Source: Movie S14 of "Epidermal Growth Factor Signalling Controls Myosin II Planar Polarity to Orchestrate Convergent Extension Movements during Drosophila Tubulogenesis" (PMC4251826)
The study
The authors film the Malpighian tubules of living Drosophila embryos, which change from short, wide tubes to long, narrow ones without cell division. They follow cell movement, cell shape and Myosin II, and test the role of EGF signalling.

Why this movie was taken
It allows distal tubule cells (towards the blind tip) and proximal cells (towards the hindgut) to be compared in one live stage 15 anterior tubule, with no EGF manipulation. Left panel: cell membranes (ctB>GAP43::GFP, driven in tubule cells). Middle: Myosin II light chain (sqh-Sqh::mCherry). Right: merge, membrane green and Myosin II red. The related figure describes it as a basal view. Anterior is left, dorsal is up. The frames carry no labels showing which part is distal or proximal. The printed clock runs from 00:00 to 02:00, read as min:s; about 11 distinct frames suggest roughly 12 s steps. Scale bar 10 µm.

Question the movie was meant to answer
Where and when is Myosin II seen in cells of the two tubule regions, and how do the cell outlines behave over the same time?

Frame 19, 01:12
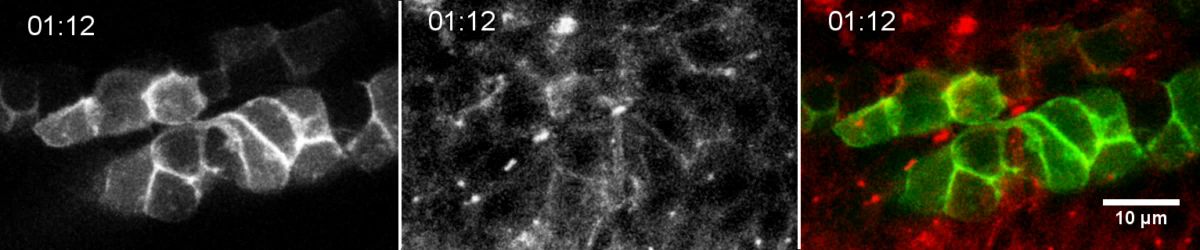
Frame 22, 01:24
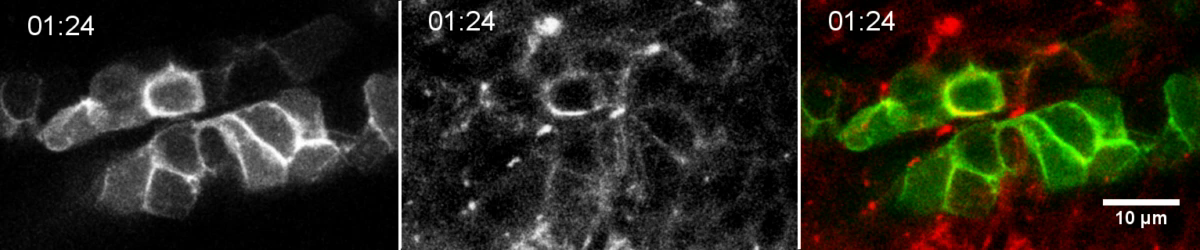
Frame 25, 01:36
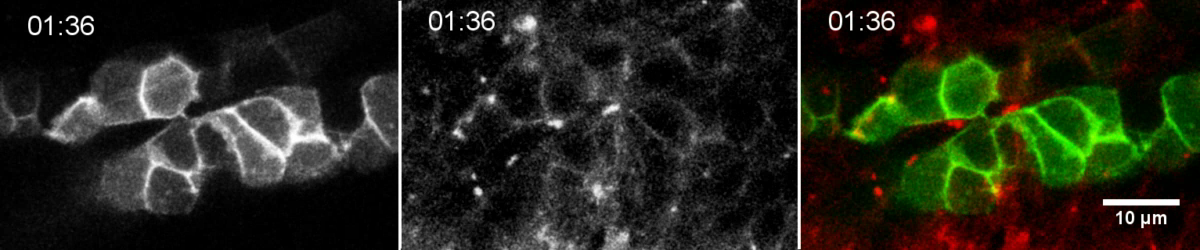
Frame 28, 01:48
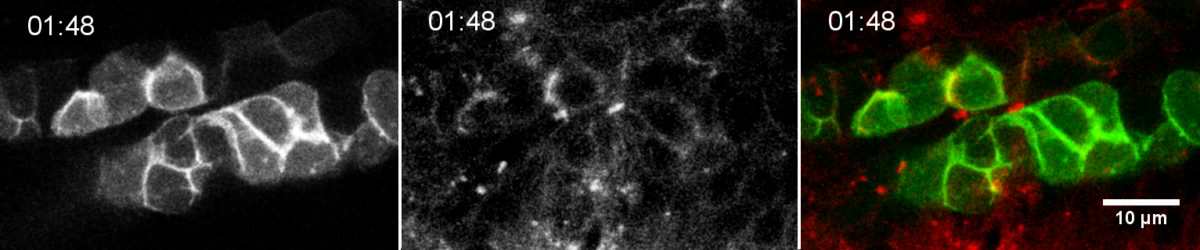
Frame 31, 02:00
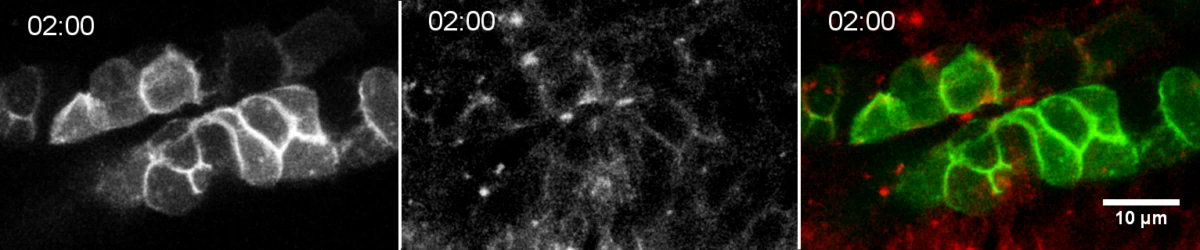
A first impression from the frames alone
One cell alternates between a filled membrane face and a dark-centred thick ring, with myosin crescents on the ring frames. Seen: GAP43::GFP fills the cell's face at 01:12, 01:36 and 02:00. At 01:24 and 01:48 the centre is darker and a bright rim appears, and those are the frames with the sharpest one-sided Sqh::mCherry arcs (gap-facing, then anterior). The notes measured about 31, 30, 39, 33 and 38 µm² over these frames, so the outline is smaller on crescent frames, mostly across the tubule. Before 01:00 myosin was a steady line. Inference: a pulsing basal cortex could gather membrane at the rim and draw the basal surface inward, so membrane appearance and myosin would change together. The apparent 24 s repeat is only two samples long, so it may be an alias of a different rhythm. Focus oscillation is the main alternative, although the lower row does not clearly alternate in the same way.

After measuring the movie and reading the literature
Kidney-tubule cell narrows when myosin crescents appear
In one fly kidney-tubule cell, two frames with a myosin crescent show the cell narrower than the broad frames that follow each, as the paper already reports; the hollow look of its membrane in those frames is clear once, slight once, and probably reflects the depth of the optical slice.

What would decide this, basal height from fast z-stacks, is not in these movies, and the one cross-movie test went against the reader's coupling.

Distal tubule cells pulse myosin at their basal edge and narrow around the tube. The reader added that one cell's membrane image flips between a filled face and a dark-centred ring in step with the crescents.

Movie S14 holds 11 distinct images. In one cell, both crescent frames are narrower across the tubule (5.8 and 6.5 microns) than the broad frame following each (7.5 and 7.3), but 01:12, without a sharp crescent, is also small (6.2). The membrane centre is darker than its neighbours in time on both crescent frames, 102, 77, 90, 82, 92. The first dip is clear; the second lies within the spread from moving the disc, its rim is not brighter, and 01:00 is equally dark-centred without a crescent. So the ring is clear on one of two crescent frames.

The reader's control was run: the one cleanly outlined lower-row cell held 75 to 79, which argues against whole-field focus changes.

In S11, one cell over 46 frames shows filled and ring looks, while another in the same plane changes in the opposite sense. Its centre-to-rim membrane ratio rises, not falls, with rim myosin (rho 0.47); an earlier outline method gave zero. The brightest crescent there seems to belong to a neighbour, so this weakens the coupling without excluding it. Membrane and myosin centres rise and fall together, in S14 (six frames, rank correlation 1.0) and S11 (0.48), but not in the S14 lower-row control (0.29, not significant). Changing slice depth predicts that, though a medial myosin patch, bleed-through or a real inward pull could too. Against a simple rule, centre brightness did not follow area in S11 or height in S14.

I infer a thin slice through a cell changing shape, tilt or local height (about 70%). A pulse drawing the base inward is possible (about 12%), and rim gathering unlikely, since total signal inside the outline falls on ring frames.

The paper owns the main event: Figure S4B marks this cell and its legend reports shortening at 1:24 and 1:48; Figure 5J shows matching crops. The passages read do not discuss face versus ring. Basal myosin linked to inward indentation is known in zebrafish retina. What is left is one cell's appearance, cause untested.

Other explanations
1) The pulse itself pulls the basal surface inward (reader's geometric form): about 12%, lowered. Needed tests: basal height (cannot be run); ring linked to rim myosin elsewhere (run, came out against). For: 2 of 2 crescent frames darker-centred than both neighbours in one cell; flat low3; zebrafish precedent. Against: S11 core/rim rises with rim myosin (detrended rho +0.47, p 0.001; core GFP +0.31, p 0.037), opposite to prediction; an earlier outline method gave 0.00 at lag 0 and +0.44 at lag -2. The brightest S11 crescent seems to belong to an unlabelled neighbour, so this test is imperfect. 01:00 is dark-centred without a sharp crescent.
2) Medial myosin patch with basal membrane changing together, not depth: about 6%; not separable here.
3) Membrane gathered at the rim: about 4%. For: rim up at 01:24. Against: rim not up at 01:48; summed GFP within the outline falls on ring frames (215 vs 225/265; 214 vs 265/241).
4) Whole-field focus oscillation: about 5%. Against: low3 flat; lower-row sharpness changes smoothly, 0.211 to 0.240, from one clean control cell.
5) Noise: about 3% for the whole pattern, but it may explain the 01:48 step. Saturation (under 1% of pixels) and repeated frames do not explain it.

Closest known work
Nearest for the event: PMC4251826 (source, opened): same cell and frames, myosin crescents with narrowing. Nearest for the proposed mechanism: PMC5110244 (opened): in zebrafish retina, basal myosin foci correlate with basal membrane indentations (transient apico-basal shortening) and basal contraction; different organ, with depth imaging. Left as new: only the filled/ring membrane appearance in one tubule cell, with an untested cause. PMC4759631 (opened): periodic basal myosin and contraction in fly follicle cells; no face/ring claim in the passages read. PMC11001887 (opened): basal pulses with ruffles and flattening in follicle cells; the base expands rather than narrows. PMC5589913 (abstract only): membrane trafficking and apical area oscillation. PMC3898071 (abstract only): tip-cell anchoring of these tubules.

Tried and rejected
Whole-field focus (low3 flat). Rim gathering (01:48 rim and summed GFP do not fit). A 24 s rhythm: two cycles only here; S11 core/rim autocorrelation 0.58 at 12 s, 0.02 at 24 s, then negative. Ring coupled to rim myosin in S11: opposite sign, zero with the first outline method. S11 area does fall with rim myosin (rho -0.50; -0.41), consistent with the paper's contraction but not with the ring claim. Caveats: S11 outlines undershoot in filled frames; a check uses a threshold footprint instead and includes some neck between cells; myosin panel alignment is approximate; p values ignore autocorrelation and several tests were run. S13 is not a membrane control (YFP-Zip shares the channel).

